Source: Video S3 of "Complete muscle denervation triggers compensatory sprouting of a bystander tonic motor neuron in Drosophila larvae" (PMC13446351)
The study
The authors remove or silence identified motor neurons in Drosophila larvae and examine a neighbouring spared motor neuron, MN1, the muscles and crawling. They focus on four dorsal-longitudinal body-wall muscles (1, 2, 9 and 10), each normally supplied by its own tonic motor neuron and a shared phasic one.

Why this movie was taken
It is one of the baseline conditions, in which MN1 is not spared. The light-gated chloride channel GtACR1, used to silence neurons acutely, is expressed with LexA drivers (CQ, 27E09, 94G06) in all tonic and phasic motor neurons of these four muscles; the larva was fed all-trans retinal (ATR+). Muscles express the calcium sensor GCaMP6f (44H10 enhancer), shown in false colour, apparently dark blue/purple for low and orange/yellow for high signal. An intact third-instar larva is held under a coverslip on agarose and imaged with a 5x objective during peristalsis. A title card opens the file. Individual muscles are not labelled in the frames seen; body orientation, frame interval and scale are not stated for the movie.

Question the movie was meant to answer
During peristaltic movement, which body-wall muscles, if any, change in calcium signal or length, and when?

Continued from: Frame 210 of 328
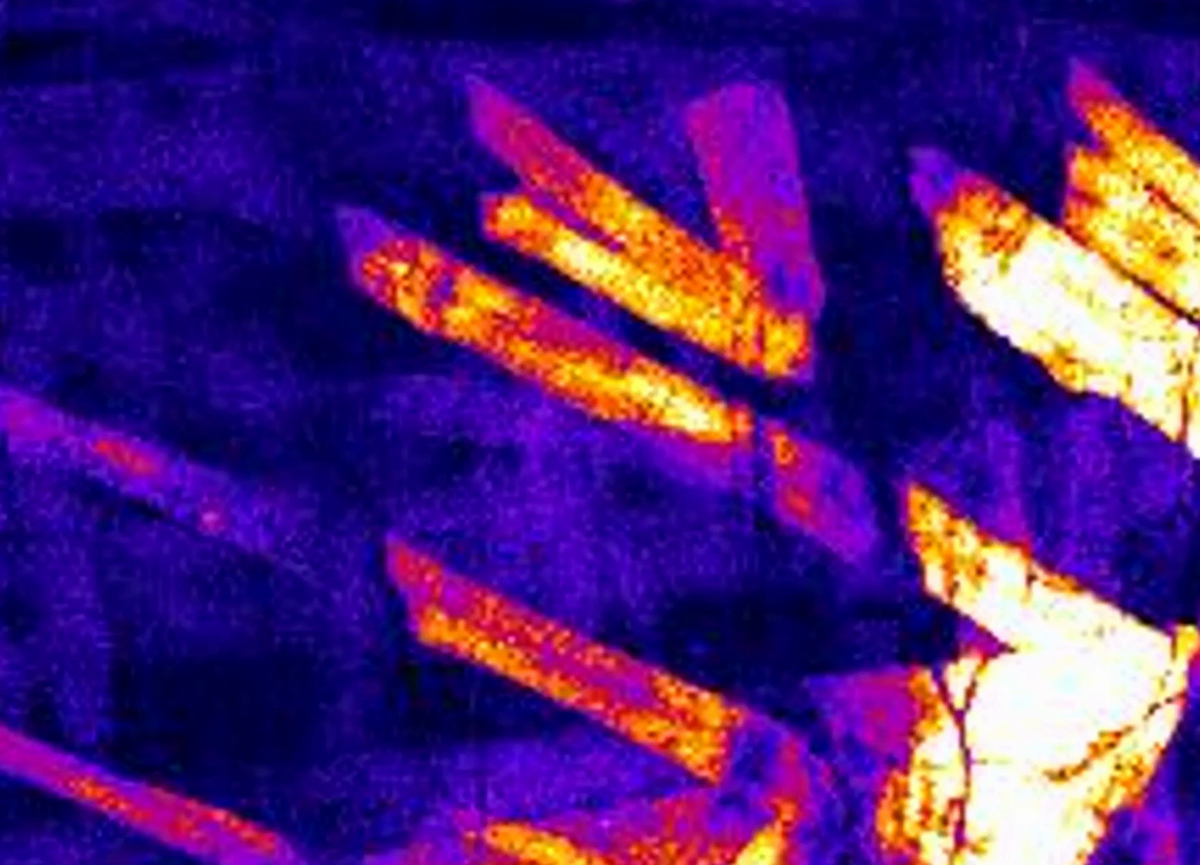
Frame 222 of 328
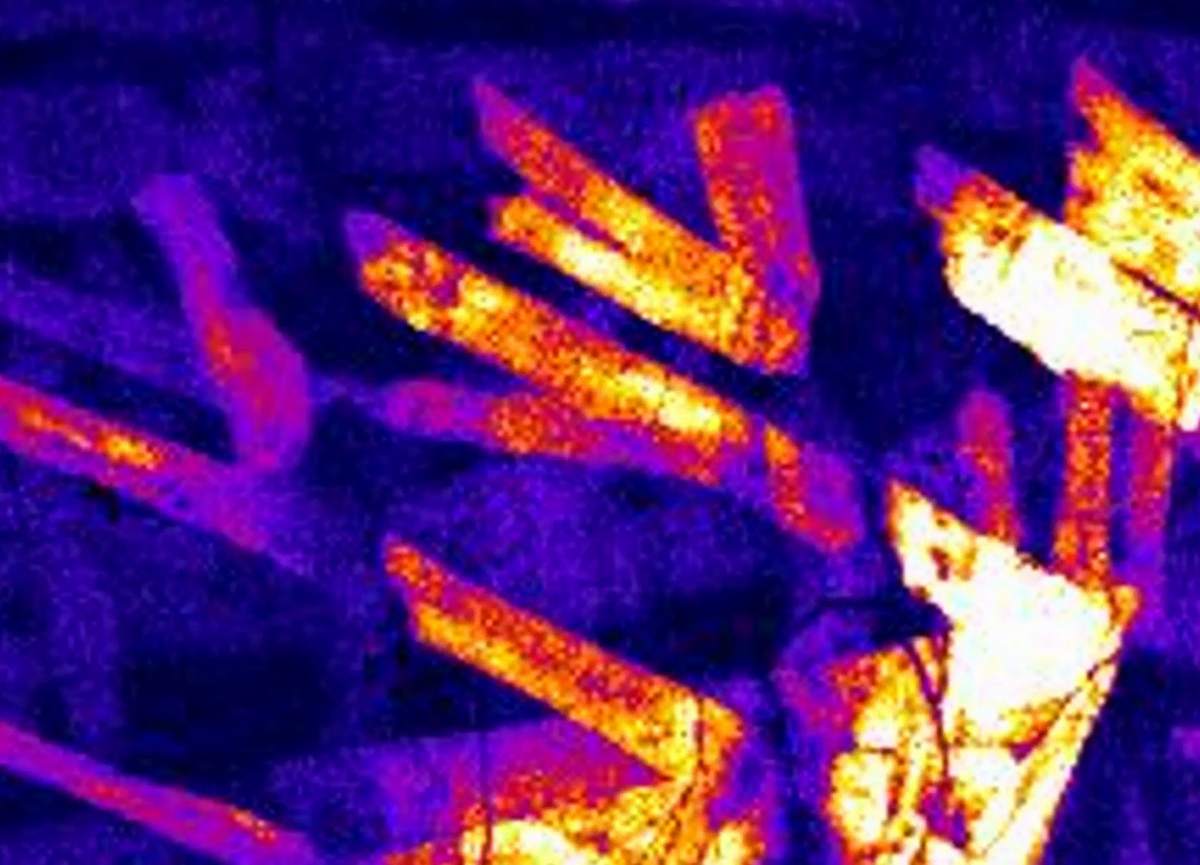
The wave is now recruiting the transverse muscles, after the oblique fibres, as motor drive moves from segment to segment. In the entry-side segment, where obliques were already at the display's ceiling, up to three parallel steep straps emerge by frame 214 and strengthen by 222. Their parallel arrangement suggests lateral transverse muscles, supporting delayed recruitment of that class. Next door, the strap lit by frame 210 gains further signal and then levels off. Farther along, a strap in the same V-shaped relation to an oblique fibre, probably its serial counterpart, is clear by 218. Spots on that oblique fibre also give way to calcium along its length.

Shortening is now visible: the brightest group narrows and its trailing end moves toward the next segment, while that segment's fibres change length little. Force thus follows calcium with a lag.

The dorsal band remains at rest despite the strong wave, which favours effective silencing. It is shifted by about 2% of a segment toward the contracting side without shortening, so its fibres are being carried passively. A thin fibre beneath an active oblique brightens late, but it lies well lateral to the outlined muscles and is probably untargeted.

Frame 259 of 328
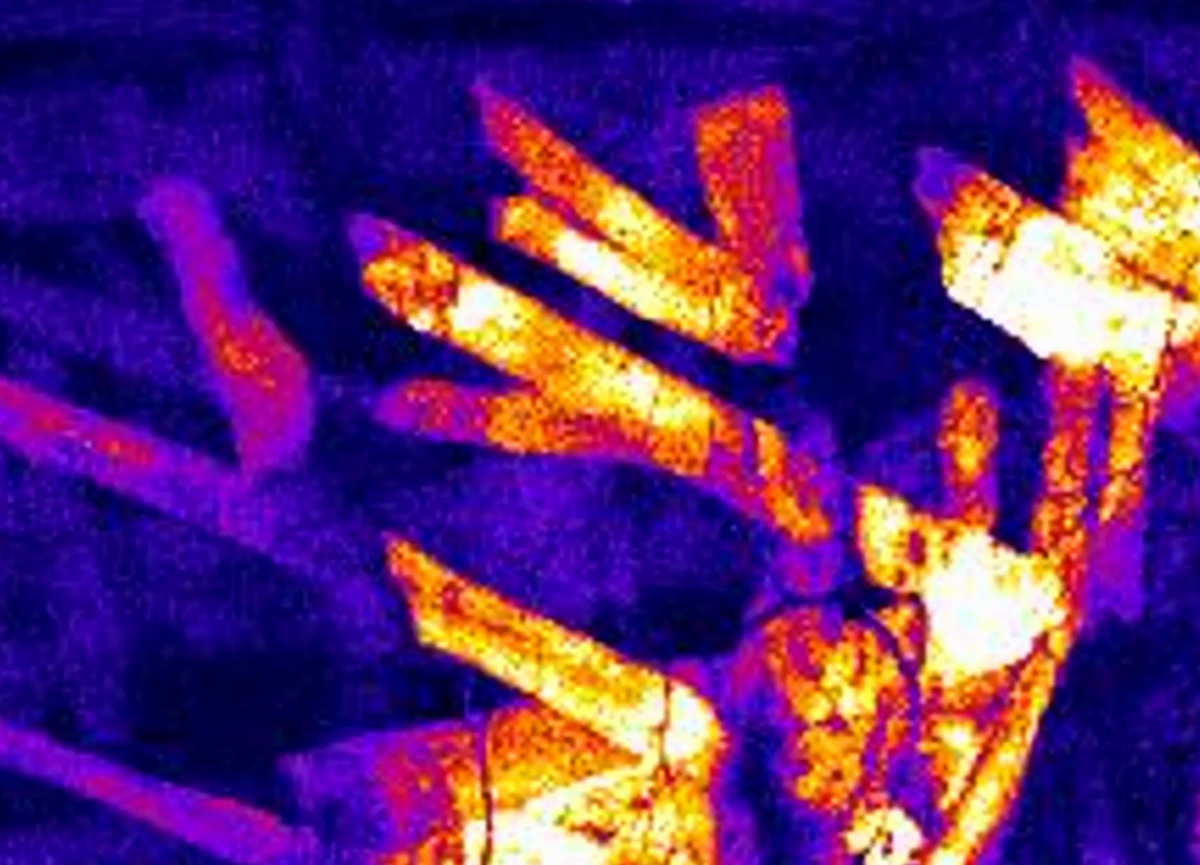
The wave is slow to pass on, and its drive dips and recovers. Around frames 243-247 calcium falls in active fibres of all three segments, by roughly a tenth to a sixth in the entry and middle segments and by almost half in the leading one, then returns to or above its earlier level in most of them by 259. Resting tissue does not dim at these frames, so this looks more like a shared weakening of motor drive than an illumination change. The entry-side group contracts throughout: its trailing end draws in while its leading tip barely moves, slowly around 239-251 and faster again by 259, so force sags and recovers with calcium. Its transverse straps gain GCaMP6f signal, consistent with late recruitment.

Next door, oblique fibres brighten further by frame 259, yet only their ends facing the contracting segment shift slightly; neighbouring tension could explain this. Coverslip restraint or weakened dorsal force might slow the wave.

The dorsal band remains at rest beside shortening fibres, so movement alone is not raising its calcium. A broad fibre lateral to it, between the two oblique groups of the middle segment, also stays at rest; it may be a longitudinal muscle outside the four named targets.

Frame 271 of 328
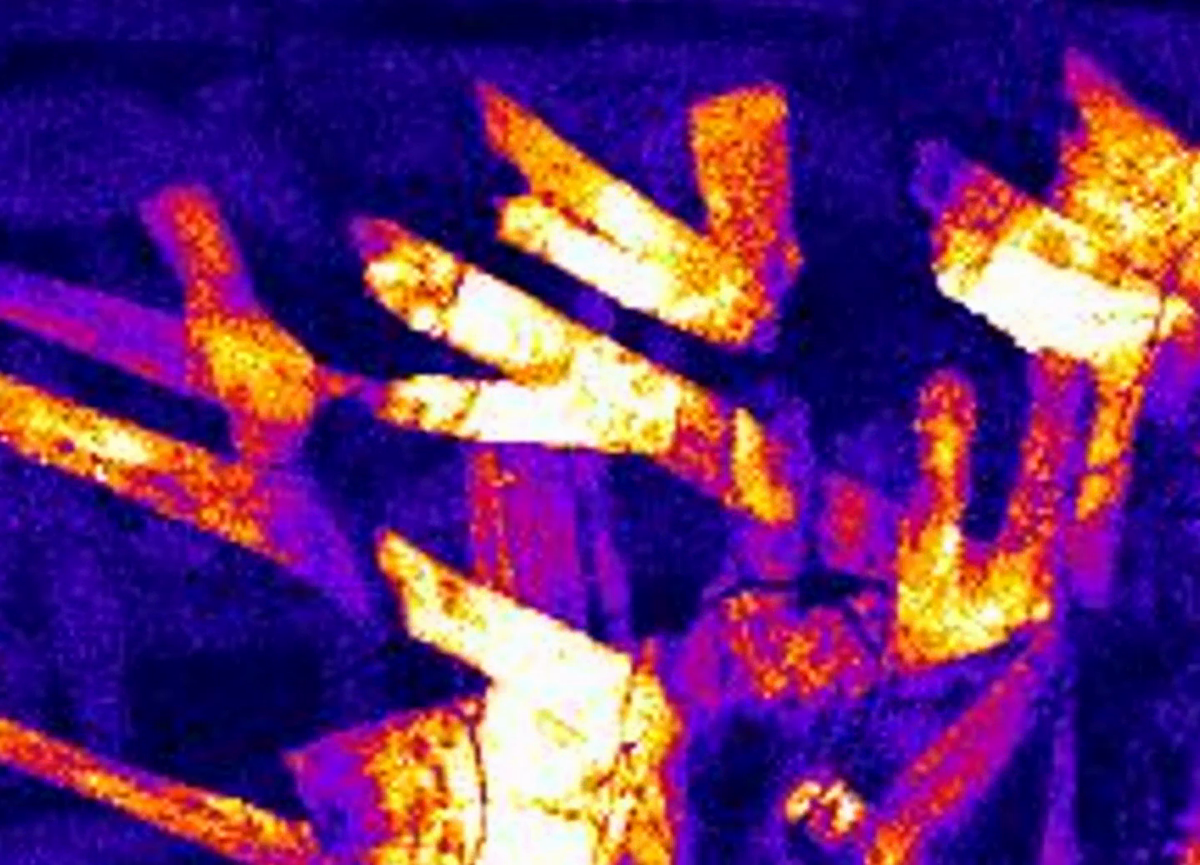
Motor drive has moved forward a segment, ending the apparent stall. In the entry-side segment, calcium is clearing from the lower group: its fibres leave the display's ceiling, while one transverse strap stays bright, fitting that muscle class's later phase. Its upper fibres remain saturated, so relaxation is uneven.

Next door, oblique fibres reach the ceiling by frame 271. The lower group's trailing end draws in by about a tenth of the fibre's length, more than its leading tip moves, so these fibres are now shortening themselves. Parallel transverse straps appear below the upper obliques only by frame 271, again after them. The farthest segment, little changed at frame 263, rises steeply between 267 and 271.

The straps cross the broad fibre that had stayed dim between the oblique groups, and its area on either side of them stays at rest. The dorsal band, home to the four targets, also stays at its resting level in both active segments wherever obliques do not overlap it. Its borders in the middle segment are displaced by only 2-3% and keep their spacing, so the targets show neither a calcium rise nor clear shortening, which is stronger support for silencing.

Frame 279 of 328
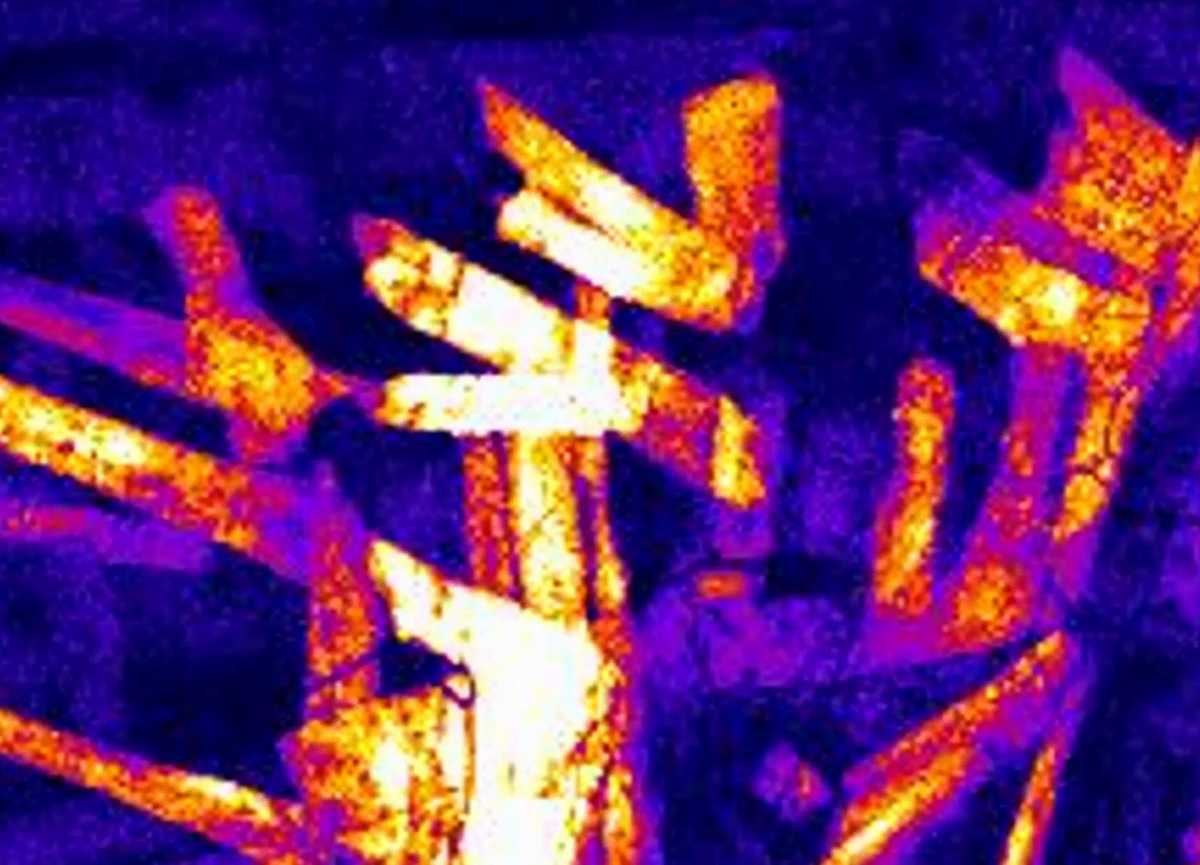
The wave's centre of activity has passed to the middle segment while the entry-side segment starts to recover. In the entry-side segment, the upper fibres leave the display's ceiling and the base of the lower V-shaped group fades, as expected once motor firing stops and calcium is pumped back into the sarcoplasmic reticulum. These fibres are still carried forward and have not visibly re-lengthened, so mechanical recovery lags calcium clearance. Recovery is not uniform: narrow oblique fibres near the lower group brighten late.

In the middle segment, the transverse straps rise steeply from weak signal to near saturation. One now shows across the already active obliques, so their signals add there. The upper obliques' trailing ends draw in while their leading tips barely move, confirming active shortening. Farther ahead, a faint steep strap appears by frame 275 beside already bright obliques, consistent with the same delayed recruitment.

The presumed dorsal band stays near baseline throughout, continuing to favour silencing of the targets.

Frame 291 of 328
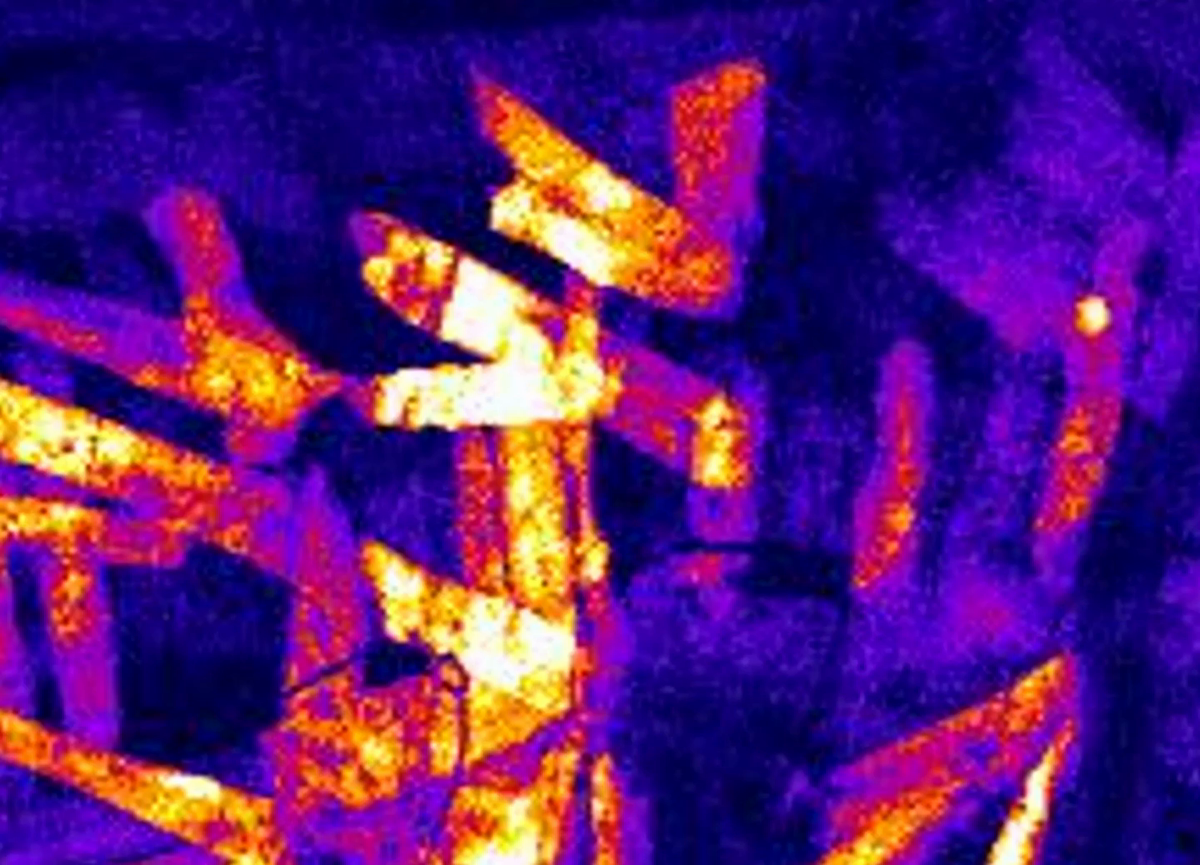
The wave's trailing side is switching off while its leading side still recruits. In the entry-side segment, the upper oblique fibres fall from strong GCaMP6f signal to a faint sheet by frame 291, with the steepest drop by frame 287. Their transverse straps fade more slowly, so the class recruited last also clears last. This fits motor firing having ended and calcium returning to the sarcoplasmic reticulum. The fibres have not clearly re-lengthened, and one narrow lower fibre brightens late.

The middle segment has passed its calcium peak: its lower group leaves the display's ceiling and its straps weaken, yet trailing ends still draw forward by roughly a tenth of the fibre's length, so force outlasts peak calcium. Farther ahead, a narrow oblique fibre brightens and a new strap appears beneath it.

A compact spot stays intense as its fibre dims. It may be a synaptic site or autofluorescent tissue, which leaves my earlier synaptic reading of such spots less certain.

The dorsal band remains near baseline, still favouring silencing.

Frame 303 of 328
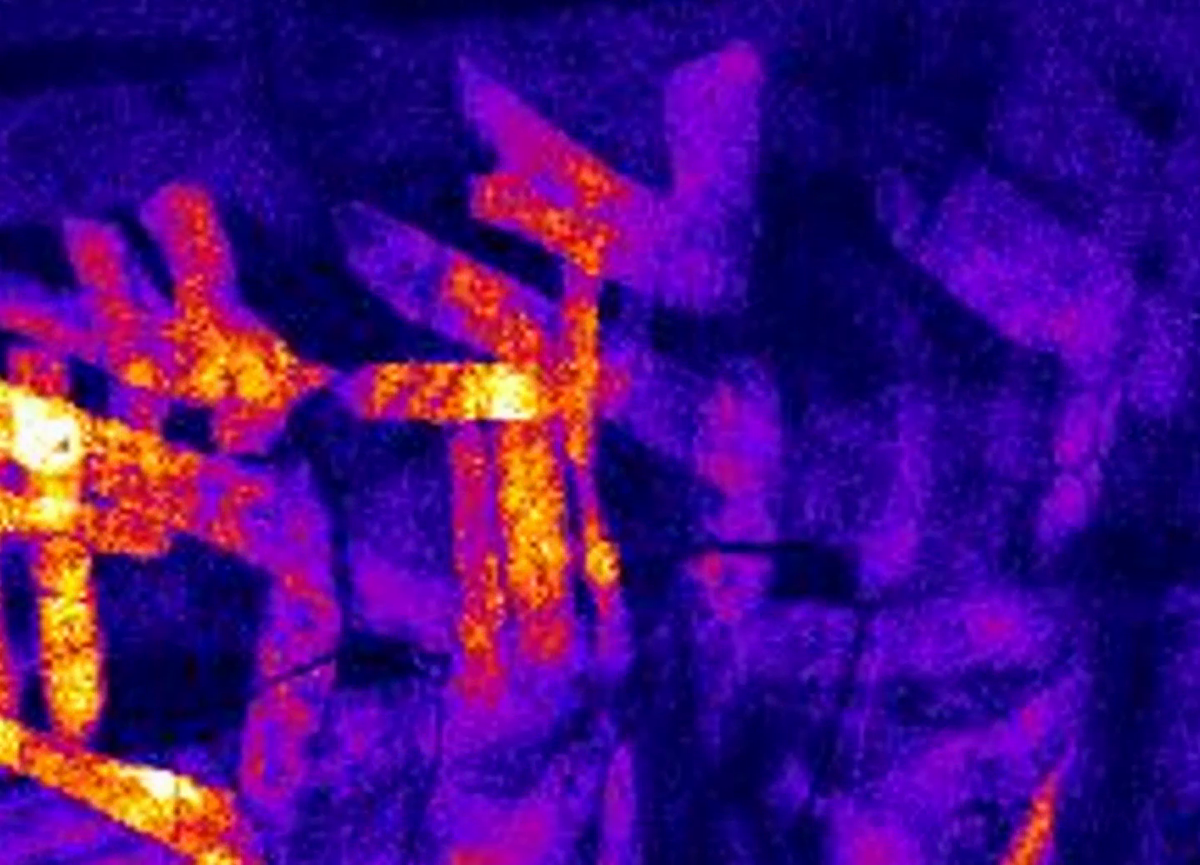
Motor drive has moved on to the leading segment as the middle segment switches off. Ahead, a transverse strap below the obliques climbs to near saturation by frame 295, and a second appears among the upper fibres by frame 299, so recruitment again runs oblique first, transverse later. The trailing ends of the lower oblique fibres draw slightly forward, probably the start of shortening there.

In the middle segment, the lower oblique group drops from the display's ceiling to a faint sheet by frame 303, fastest between 295 and 299. Its parallel straps fade less, repeating the entry-side order of clearance. The entry-side muscles are nearly back to resting calcium, apart from a narrow lower fibre, but show no clear re-lengthening.

The compact spot shrinks and vanishes as its fibre dims, making autofluorescence less likely than a local calcium signal, though movement could hide it.

The dorsal band has now stayed near baseline through a full rise and fall in neighbouring muscles, consistent with silenced targets.

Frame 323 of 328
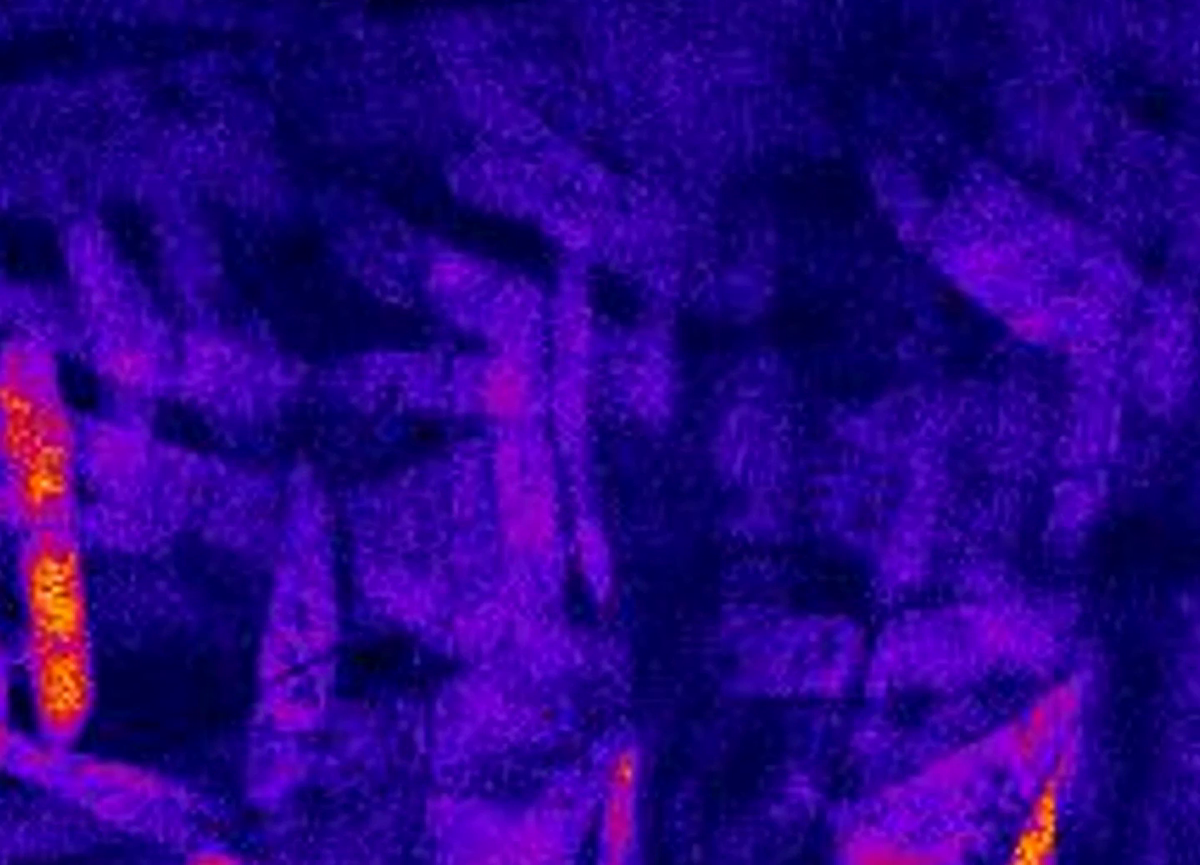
The wave is leaving the leading segment, so calcium has risen in three successive segments and fallen in the first two while the dorsal band stayed near baseline. In the middle segment, the remaining oblique fibres lose most of their GCaMP6f signal by frames 310-313, but their transverse straps stay bright until about 316 and are faint by 323. Ahead, the bright obliques fall most steeply after 316, leaving one strap still strongly active. Recruited later and cleared later, the straps seem to follow a shifted period of motor firing, although slower calcium clearance could contribute.

The large entry-side oblique keeps its length within a few percent over this interval, so any re-lengthening is too small to separate from its faint, uncertain ends. Lower slivers brighten by 323, from late recruitment or movement into view. The dorsal border of the middle segment, pulled slightly toward the contracting side during the wave, has returned close to its starting place, as expected of fibres moved passively.

The dorsal quiet strongly fits silencing of muscles 1, 2, 9 and 10, although the live frames carry no outlines and the match rests on their earlier position.

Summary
A peristaltic wave travels as motor neurons in successive segments fire, each raising calcium in its fibre and then shortening it. Here GtACR1 should hold the motor neurons of muscles 1, 2, 9 and 10 silent while other muscles keep their drive. After the title card and a held, outlined image (frames 47-118), a strap in the leading segment finishes clearing calcium, probably the tail of an earlier wave, since the same strap is again the last one active at frame 323. Edge fibres begin to brighten at about 162. Obliques light up in the entry-side segment by 194-198 and next door by 198-210; steep straps, probably transverse muscles, mostly follow (210-222). Shortening lags calcium and is clear by 222. Drive dips in all three segments around 243-247, then recovers and moves on: the middle segment peaks at 271-279, and the leading segment is strongly active from 279 to about 303. Calcium clears in the same order and is low almost everywhere by 323, except in one leading strap and a few slivers. The dorsal band stays at its resting level throughout. If the larva is crawling forward, the entry side is posterior.

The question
Largely answered. Oblique and transverse muscles in three successive segments show large calcium rises (about 162-323), with middle-segment obliques reaching roughly seven times rest on the display scale, and active oblique groups shorten (about 210-303). The dorsal band where muscles 1, 2, 9 and 10 were outlined stays within about 10% of rest in the parts not crossed by active obliques. Its borders in the middle segment shift together by only 2-3% of the segment's length and return, which is passive displacement, not clear shortening. In the paper's recording of the same genotype without retinal, the matching dorsal muscles brighten four- to sevenfold and visibly shorten by roughly a quarter or more; in its recording with the neurons ablated, the band also stays dark. This supports loss of motor drive through GtACR1 as the cause. The remaining limits are one wave in one larva per condition, false-colour display values, no outlines on live frames, and obliques crossing part of the target area.

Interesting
1. Straps rise after obliques and clear later, in more than one segment (frames 210-323). Other larval work finds longitudinal muscles active before transverse ones, through a GABAergic delay onto lateral transverse motor neurons (PMC4980426) and delayed excitation from neighbouring segments (PMC6572865). I am fairly sure of the order, less of the cause here; the short dorsal strap is probably muscle 18, not one of that lateral group. Silencing either circuit while imaging both muscle classes would test it.

2. A broad fibre between the two oblique groups of the middle segment also stays dark, although a fibre in the matching place lights up without retinal. It could be muscle 4, whose neuron belongs to the same dorsal-longitudinal group as the targets (PMC6994239), so silencing may reach beyond the four named muscles. Confidence is moderate that it is dark, low on its identity. Mapping which motor neurons the drivers label would decide.

3. Drive sags in all three segments at about 243-247, with slowed shortening in the entry-side segment, before activity advances. Weak dorsal force might reduce the sensory feedback that helps the wave travel; blocking that feedback slows peristalsis in other work (PMC3247229). Coverslip restraint could do the same. Confidence is low. Comparing timed waves with and without retinal, under identical restraint, would test it.

